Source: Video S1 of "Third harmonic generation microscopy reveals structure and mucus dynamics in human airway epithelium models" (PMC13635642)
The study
The authors use label-free third harmonic generation (THG) microscopy, with a 1 MHz laser at 1,300 nm, to image human bronchial epithelium grown at an air-liquid interface and the mucus on top of it. THG signal arises at optical interfaces and heterogeneities, so no stain is needed.

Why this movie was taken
To follow objects naturally present in the mucus (mucins and cellular debris) at set heights above the epithelial base: (a) 55 µm, near the periciliary layer, (b) 65 µm, (c) 75 µm, (d) 85 µm. Grey is THG signal. Purple circles (software-detected objects) and coloured lines (their tracks) are drawn by tracking software (TrackMate, with some manual tracking); the lines are already visible in the first frame. The printed clock runs from 0.0 to 197.1 s. Each panel should be about 200 × 200 µm, from the field of view given for the matching figure; no scale bar is shown. The donor, and whether the four heights were recorded simultaneously, are not stated in the text available.

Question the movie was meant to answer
How do objects in the mucus move at different heights above the epithelium?

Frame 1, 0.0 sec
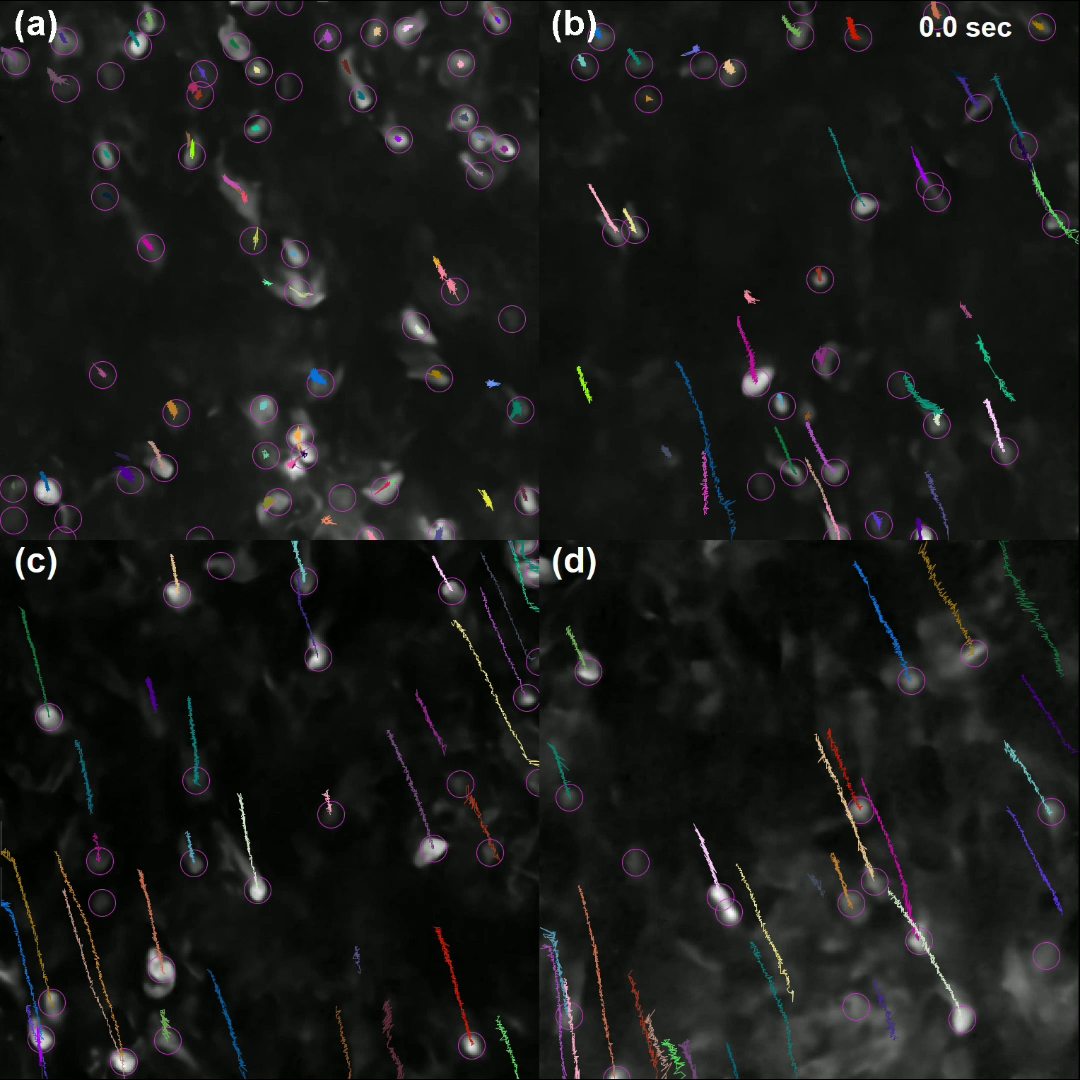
This is human bronchial epithelium at an air-liquid interface. In such cultures, secretory cells release mucins that swell into a gel, while ciliated cells beat in the thin periciliary liquid and push the gel along from below. That transport normally clears trapped particles and dead cells from the airway. The experiment asks how motion near the cilia compares with motion higher in the mucus, using the mucus's own contents as tracers; THG picks them out because their optical properties differ from their surroundings.

At 55 µm the mucus-epithelium border holds many compact bodies, some drawn out or tailed. Many are roughly 10 µm across, so they are probably shed cells or large debris rather than single mucins. At 65 and 75 µm, discrete bodies sit in a darker gel, and at 85 µm a cloudy texture suggests uneven mucus.

One frame cannot show motion, but the predrawn tracks preview it: short and tangled at 55 µm, mixed at 65 µm, and often long and nearly parallel above. Many bodies sit at one end of their track, so they should drift toward the other. Parallel paths suggest a gel carried as a coherent sheet, with material below held back, perhaps by tethering to the epithelium.

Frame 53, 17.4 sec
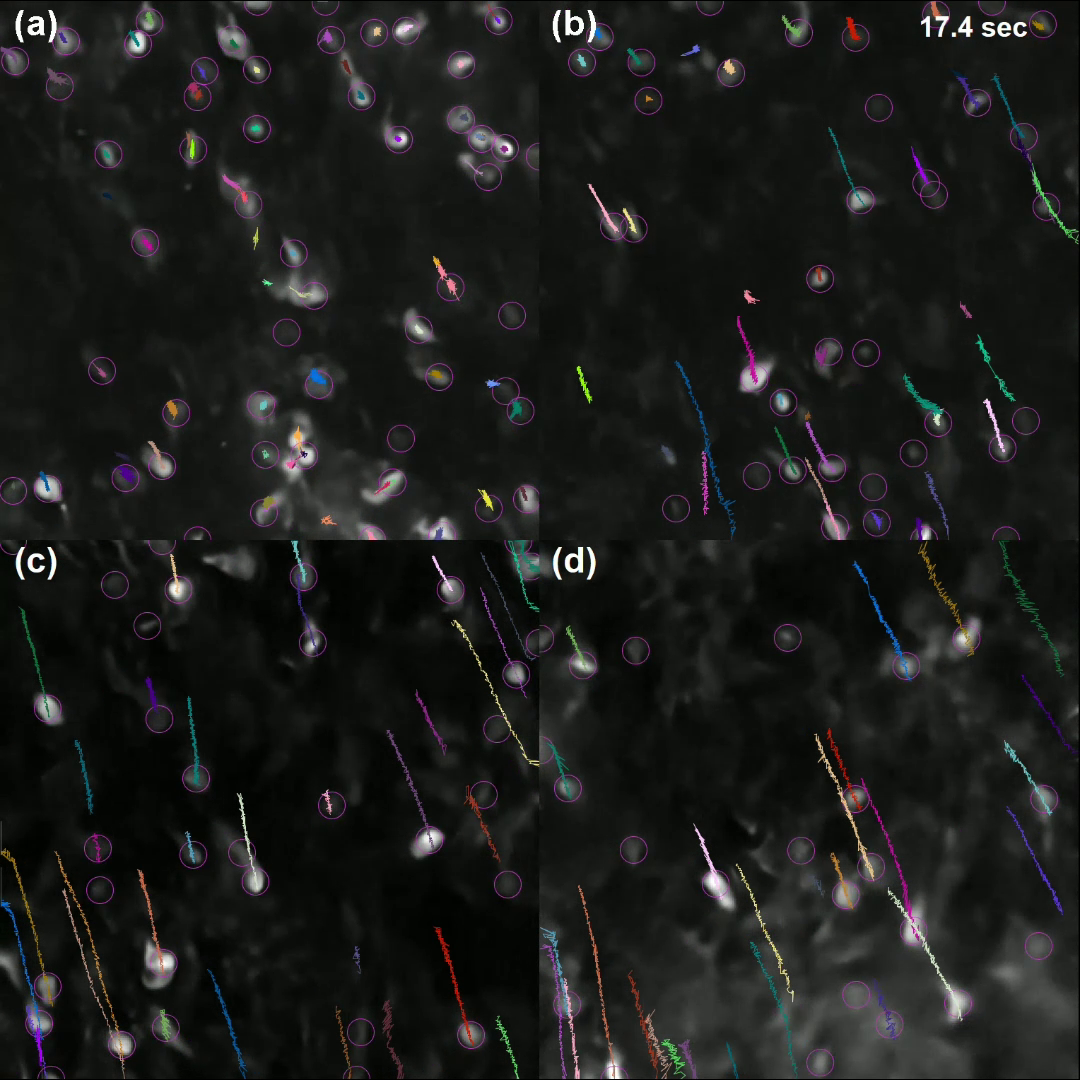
The mucus is creeping as a slow sheet, and its lower face lags. At 75 and 85 µm most bodies shift the same way along their drawn paths, confirming the direction guessed earlier, by roughly 3 to 6 µm in 17 s, or about 0.2 to 0.35 µm/s at the assumed scale; one at 75 µm covers about 8.5 µm. At 65 µm one body keeps pace at 6 µm and another makes 3 µm, but most move only about 1 to 2 µm, and at 55 µm most stay within a micron. This gradient fits shear between a mobile gel and material held near the epithelium, probably by adhesion or mucin strands.

In other human bronchial cultures cilia can turn the mucus at up to about 200 µm/s near the rim of the chamber (PMC5799192), so coupling here is probably weak, or the gel thick and resistant. Cilia are not visible, so slow settling or drainage of the gel could also contribute. The hazy texture at 85 µm largely keeps its pattern and drifts along with the compact bodies, so it is probably mucus carried in the same gel rather than loose fluid passing through it.

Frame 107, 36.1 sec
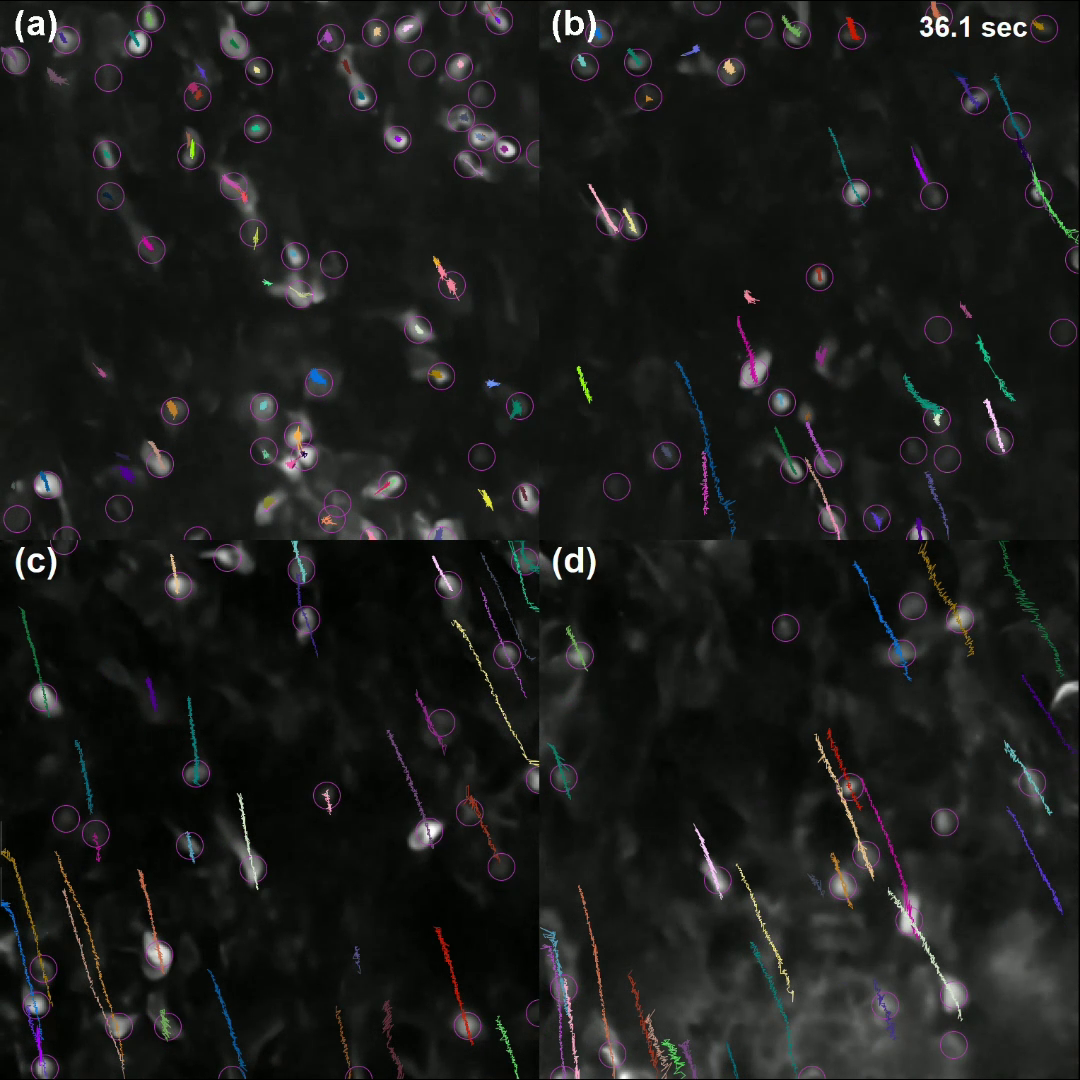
The upper mucus keeps creeping the same way at a similar pace, but it flows more as a deforming gel than as the single sheet suggested earlier. At 75 and 85 µm most bodies advance about 3 to 5 µm in 19 s. Some cover 7 to 9 µm and a few only about 2 µm, so bodies at the same height share a direction but not a speed. This probably reflects uneven mucin density or attachment, although bodies sitting at slightly different depths could also explain it.

The 65 µm layer behaves like a transition zone: some bodies move about 5 µm while others hardly shift. At 55 µm most remain in place, as expected if they are held by mucin strands or still attached to the epithelium. The steady lag below weakens settling as a main cause, since the motion is sideways and consistent, but it does not separate ciliary drive from drainage.

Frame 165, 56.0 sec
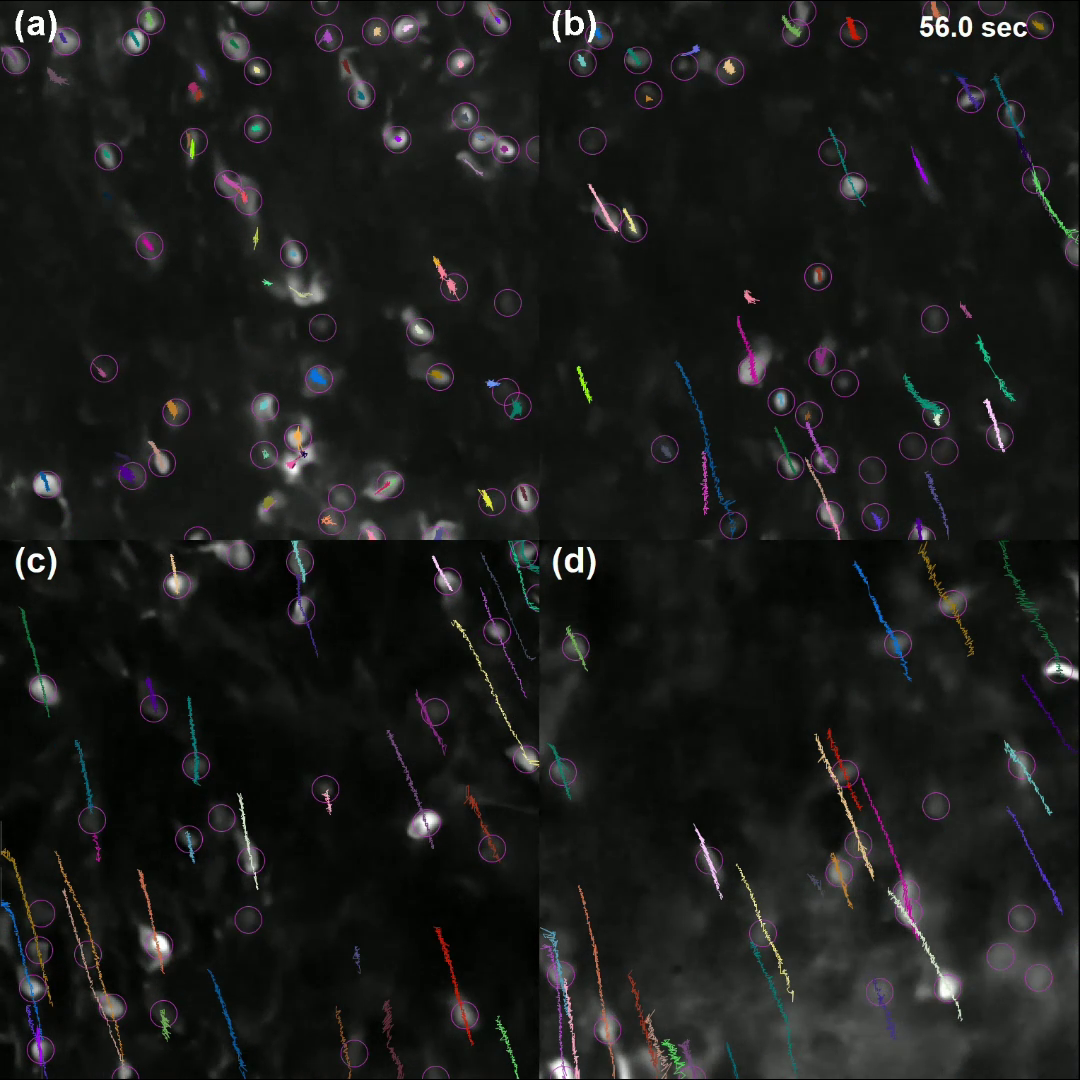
The mucus keeps yielding like a viscous gel under a steady push, with no surge, stall or recoil over this interval. Most bodies at 75 and 85 µm creep another 2 to 7 µm in 20 s in the same direction, and a few near the field's edges reach almost 9 µm. At 65 µm most manage less than 2 µm, with one or two at about 5, and at 55 µm usually 1 µm or less. Held bodies neither break free nor spring back, so any strands tethering them probably outlast this interval. This steadiness also makes the comparison of heights more trustworthy if they were recorded one after another.

Fresh debris enters from upstream at 65, 75 and 85 µm, so the flow extends beyond this field. At 85 µm a bright curved body moves in by about 8 µm. Its shape switches from an arc to a flat bar, back to an arch near 50 s and to a bar again by 56 s. Such quick switching suggests that it is tilting, or that different slices of it pass through focus, rather than being lastingly bent by shear.

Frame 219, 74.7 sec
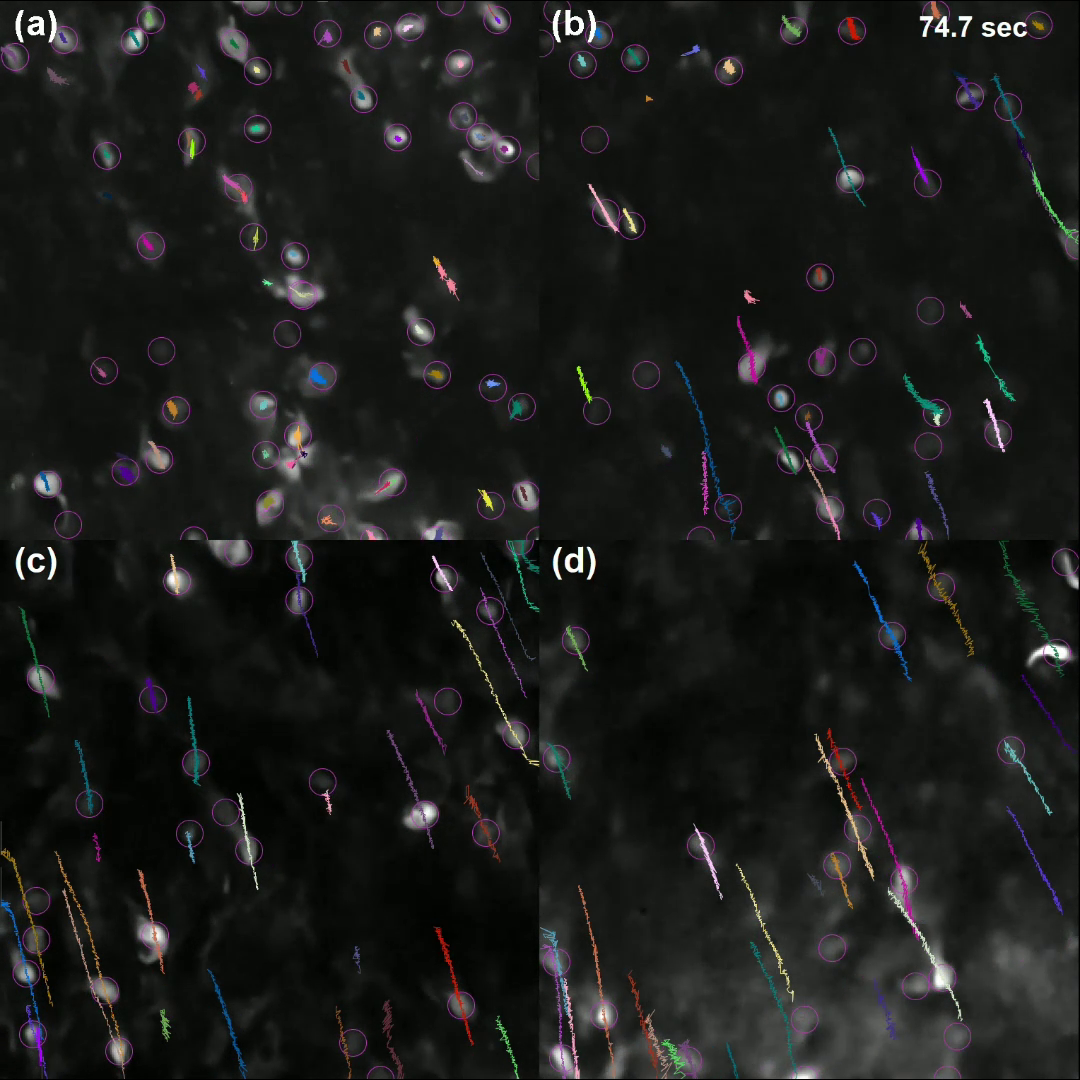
The mucus continues its steady creep, and the useful new detail is sideways: at 75 µm, some parts of the gel travel faster than others at the same height. Several bodies near both sides of the field advance about 5 to 9 µm in 19 s, while many toward the middle manage only 2 to 4 µm. The faster bodies also tend to have the longer drawn tracks, so the difference probably lasts. Patchy tethering or uneven gel stiffness could produce this, as could uneven ciliary drive below.

At 65 µm most bodies move only 1 to 2.5 µm, yet one covers about 7 µm close to much slower neighbours, so the grip on this layer is patchy too. At 55 µm material stays held.

At 85 µm the curved body drifts another 7 µm or so and looks like an arc again, continuing the earlier switching and again favouring tilt or focus over lasting bending. Another bright fragment comes in across the same upstream edge, beside and slightly ahead of the curved body.

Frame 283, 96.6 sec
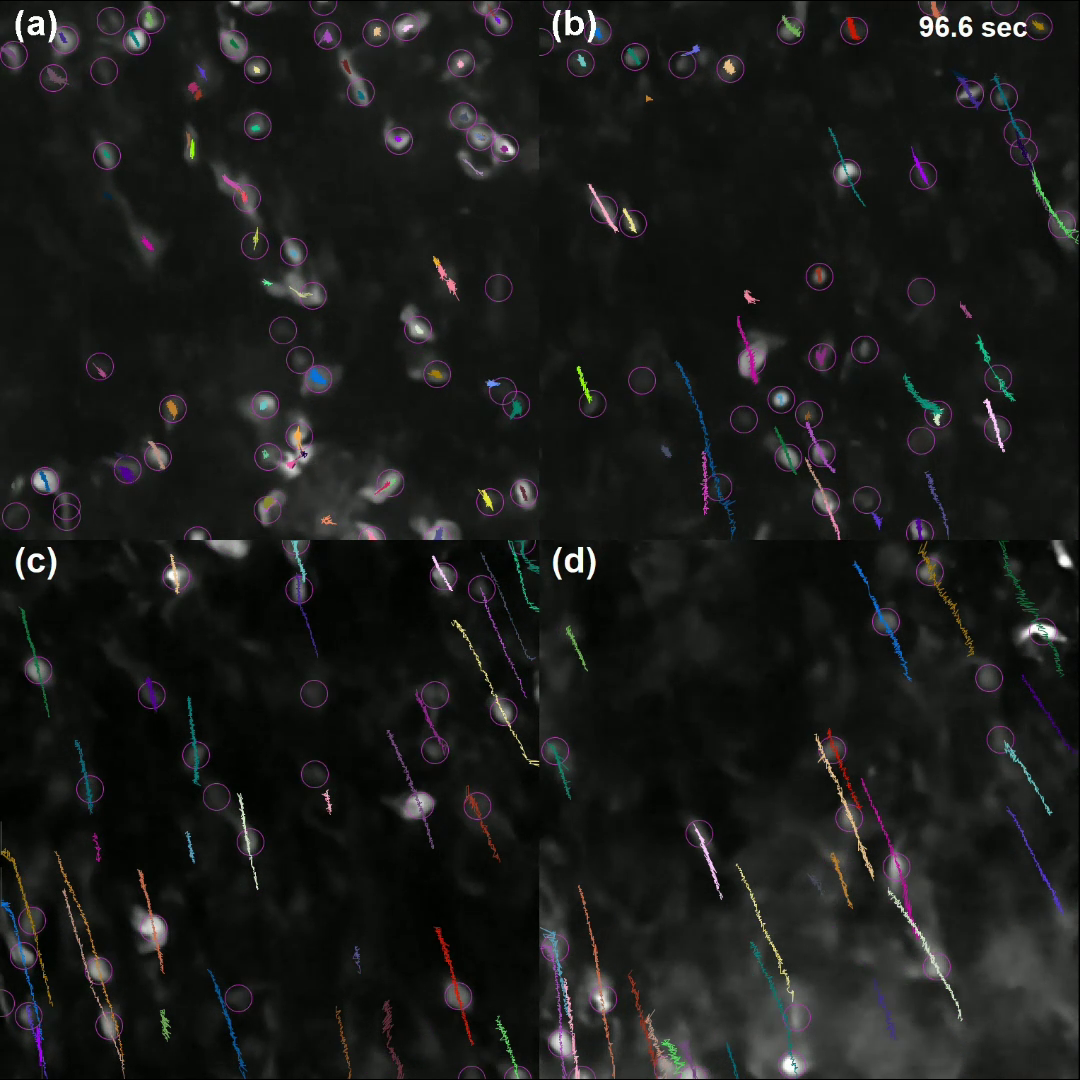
The gel keeps creeping at about its earlier pace, and the uneven speeds at 75 µm persist: several bodies along both sides advance about 7 to 10 µm in 22 s, while many in the middle manage 2 to 4 µm. The boundary can be very sharp. Toward the downstream edge, one body covers about 9 µm and slides past another that moves only about 1 µm, with some 15 µm between them by 96.6 s. The gel between them must be yielding strongly, or the slow one sits at a slightly different depth or is tethered from below.

Fast transport may also be aligned between heights. Near the same side, a 65 µm body covers about 8 to 9 µm, 75 µm bodies 9 to 10 µm, and the curved body at 85 µm about 9 µm. If the panels share one field, a lane of freer gel may run through these depths.

Most other 85 µm bodies move a fairly even 4 to 6 µm, with a few slower, perhaps because the epithelium's patchy grip is partly smoothed out higher in the gel. At 55 µm material remains held. The curved body alternates between flatter and more arched forms, again favouring tilt or focus over lasting deformation.

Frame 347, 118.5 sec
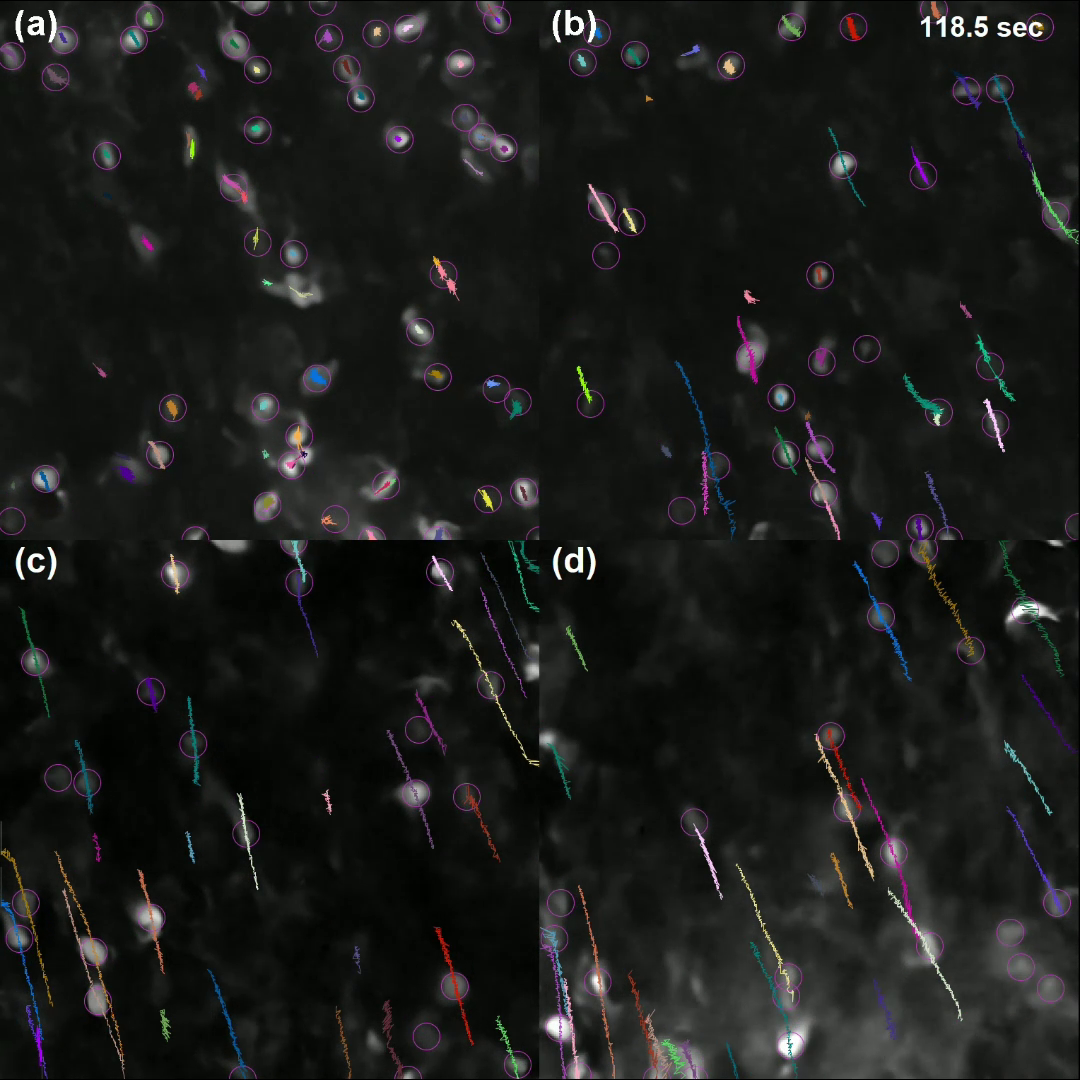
The mucus keeps flowing at its earlier pace, and it is sheared from place to place even well above the epithelium. At 85 µm one body creeps only about 3 to 5 µm in 22 s while a neighbour some 25 µm away covers 6 to 7 µm, and the curved body leads at about 9 µm, so any smoothing of the patchy grip at that height is incomplete. At 75 µm, two bodies on neighbouring paths near the side opposite the curved body advance about 7 and 10 µm, and the trailing one gains on the other. The gel between them must yield, unless they lie at slightly different depths and slide past each other.

The proposed lane of freer gel persists only in part: on the curved body's side, the fastest 75 µm body moves about 10 µm, but 65 µm bodies there manage only 3 to 5 µm. The lower mucus probably limits the lane. At 55 µm material stays held.

